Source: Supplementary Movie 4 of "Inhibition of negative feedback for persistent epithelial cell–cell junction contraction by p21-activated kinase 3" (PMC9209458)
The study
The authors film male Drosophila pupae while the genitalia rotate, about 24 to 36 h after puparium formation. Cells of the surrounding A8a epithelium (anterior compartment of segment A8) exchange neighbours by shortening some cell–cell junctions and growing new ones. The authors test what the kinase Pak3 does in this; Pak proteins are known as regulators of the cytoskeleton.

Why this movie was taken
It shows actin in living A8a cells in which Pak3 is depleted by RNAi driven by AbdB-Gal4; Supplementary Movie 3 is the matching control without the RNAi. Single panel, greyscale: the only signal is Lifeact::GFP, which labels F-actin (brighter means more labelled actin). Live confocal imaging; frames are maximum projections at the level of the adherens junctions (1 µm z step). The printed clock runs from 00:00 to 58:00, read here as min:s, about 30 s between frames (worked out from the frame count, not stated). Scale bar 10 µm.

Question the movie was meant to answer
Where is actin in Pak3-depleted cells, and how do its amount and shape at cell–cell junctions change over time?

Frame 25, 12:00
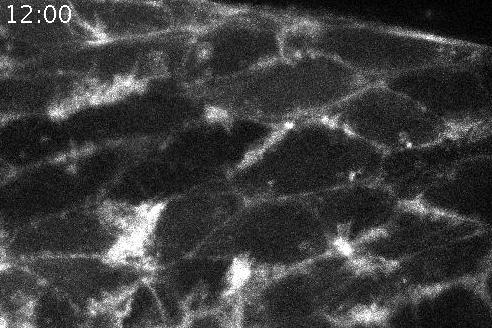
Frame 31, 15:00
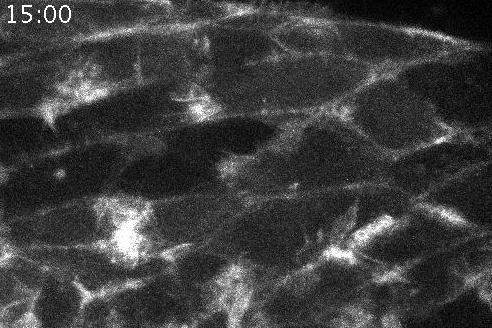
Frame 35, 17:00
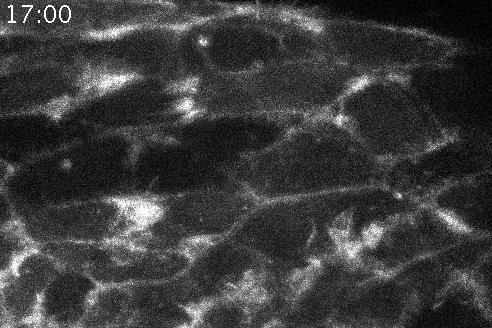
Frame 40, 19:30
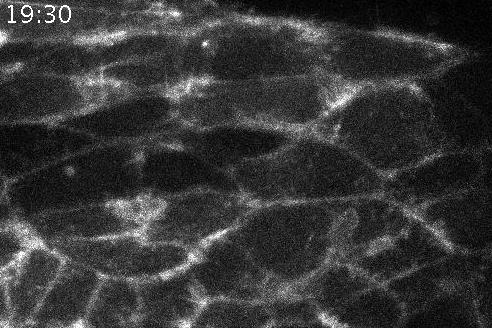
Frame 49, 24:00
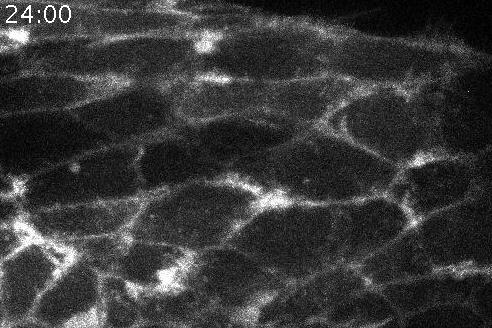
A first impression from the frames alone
A micrometre-sized actin body appears to leave a junction and then outlives every other actin structure. At 11:30-12:00 a small lobe hangs below an actin patch on this cell's upper border, and by 13:00 it is a separate round spot inside the cell. The same spot, about 1 µm across, can be followed in almost every displayed frame to 58:00. It drifts with its cell, barely changes shape for about 40 minutes, and becomes larger, brighter and perhaps hollow by 58:00. Local actin signal elsewhere loses its correlation within about 5 minutes, so this object belongs to a different stability class. The notes never mention it. It could be an actin-coated piece of internalised junction or membrane, a midbody remnant, or an apical structure. If it is internalised junction, Pak3-depleted cells may remove junctional actin partly by pinching it off.

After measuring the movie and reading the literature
A long-lived actin dot later swells
In one film, a one-micrometre actin dot already sitting on a cell border at the start comes off it, drifts with the tissue almost unchanged for about 40 minutes, and then swells and brightens around the time a thin actin protrusion from a neighbouring clump reaches it.

What this body is cannot be tested here: there is no membrane, midbody or phagosome label and no depth. Everything below concerns one body in one Pak3-depleted pupa.

The body is real. It is about 1 um wide, follows its tissue, and from frame 27 to 97 keeps its signal within 6%. Of 492 isolated-spot tracks the two longest, 36 and 27 detections, are both this body; the 99th percentile is 7 frames.

Its proposed birth is wrong. A spot of similar size and signal already sits on that border in frame 1. An actin patch then forms around it, it hangs as a lobe at frames 19-24, and is clear by frame 26. The simplest reading is an existing body coming off the border, though the link across frames 18-24 is inferred because spot and patch merge. It is not good evidence that these cells remove junctional actin by pinching it off, even if the paper does show E-Cadherin-positive protrusions (Fig. 4c).

Late in the film the body reaches the opposite border. At 52:30-54:00 a thin protrusion from a large clump touches it. Signal above a strict local background goes from 5,538 to 6,758 and then 9,643. None of the 79 frames before (27-105) had a comparable link. Against cause: brightening starts before unbroken contact, the earlier bridge to the border was followed by no coat, the ring measure is noisy, and this is one event.

A second body lasts about 20 min, changing between compact and ring forms. The control Lifeact movie had no strict run above 12 frames; synthetic copies exceeded 12 in 10 of 12 trials but 30 in only 4. With looser settings the control had more medium-length tracks than the mutant. A Pak3 effect is therefore not shown.

The best reading, about even odds, is a pre-existing particle such as a midbody remnant, cell fragment or phagosome that later gains actin. A surface structure seen through projection remains possible, since it slips about 4 um against the tissue.

The paper's actin text, Figs 2 and 4 and Supplementary Figs 2 and 4 concern junctional protrusions only. The nearest opened paper shows internalised midbodies in HeLa cells, captured by actin protrusions and carrying dynamic actin. What is left as new is a single unidentified example in a living epithelium. Raw z-slices, markers and counts in several control and Pak3 RNAi pupae would decide it.

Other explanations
1. Junction pinched off at 11:30-13:00 (first reader): about 0.1. FOR: measurable bridge at f18-24; the paper shows E-Cad-positive protrusions with locally reduced E-Cad at their base (Fig. 4c). AGAINST: a similar spot was on the border 12 min earlier; no large E-Cad body seen in the frames sampled from Pak3 RNAi Movie 2, which is another animal with weak signal.
2. Apical or basal structure or surface debris seen through the projection: about 0.2. FOR: slips about 4 um against local flow and passes from upper to lower border. AGAINST: follows the tissue step by step; grows at the end.
3. Autofluorescent or aggregated GFP particle: about 0.1. FOR: constant signal. AGAINST: late growth to about 1.7 times, unless new actin surrounds an inert particle.
4. Two different spots, one on the border and another arising at f19-25: about 0.1. FOR: tracker switching and merging. AGAINST: same size class and similar signal before and after.
On the separate question of the late contact, coincidence is about as likely as cause (0.5): n = 1, brightening starts first, and protrusions are frequent; thin filaments near the body at f11-14 scored only 20-25 on the neck measure, so weak contacts would be missed.

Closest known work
PMC6639393 (opened by passages), nearest: post-abscission midbodies are taken up by HeLa cells through actin-rich protrusions, persist for hours, and carry dynamic, asymmetric actin patches and tails. Same: long-lived small particle, actin protrusion reaching it, changing actin around it. Different: cultured human cells fed purified, labelled midbodies; here there is no marker and no proof of uptake. Left as new: only a single unidentified example in a living fly epithelium.
PMC7744523 (opened by passages): F-actin leaves phagosomes, and in Syk-knockout HL60 cells forms around them again. Same: actin reappearing around a particle. Different: professional phagocytes and microbes.
PMC5712531 and PMC7262594 (search abstracts only): engulfment by non-professional cells in the fly ovary and by fly embryonic macrophages.
No search hit described such bodies in the A8a epithelium.

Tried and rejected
Loose tracking in the control gave an apparent 68-frame track; viewing it showed no persistent spot, only linked grain, so a stricter tracker was used and tested with synthetic bodies. Under a looser isolation limit the control had more tracks of 10 or more frames than this movie (14 against 6, longest 22 against 38), so long-lived spots in general are not specific to Pak3 RNAi. The bright ring near (275,127) at 43:30 is a border patch that forms and disperses, not a long-lived body. The second body alternates compact (f14, f22-24, f34, f40) and ring or diffuse (f5-6, f18-20, f27-31, f37-38) forms; thread-like links near f28 and f35-38 are too faint to count as contacts. E-Cad tracks (longest 55 in control, 17 in Pak3 RNAi) were not inspected and carry no weight.

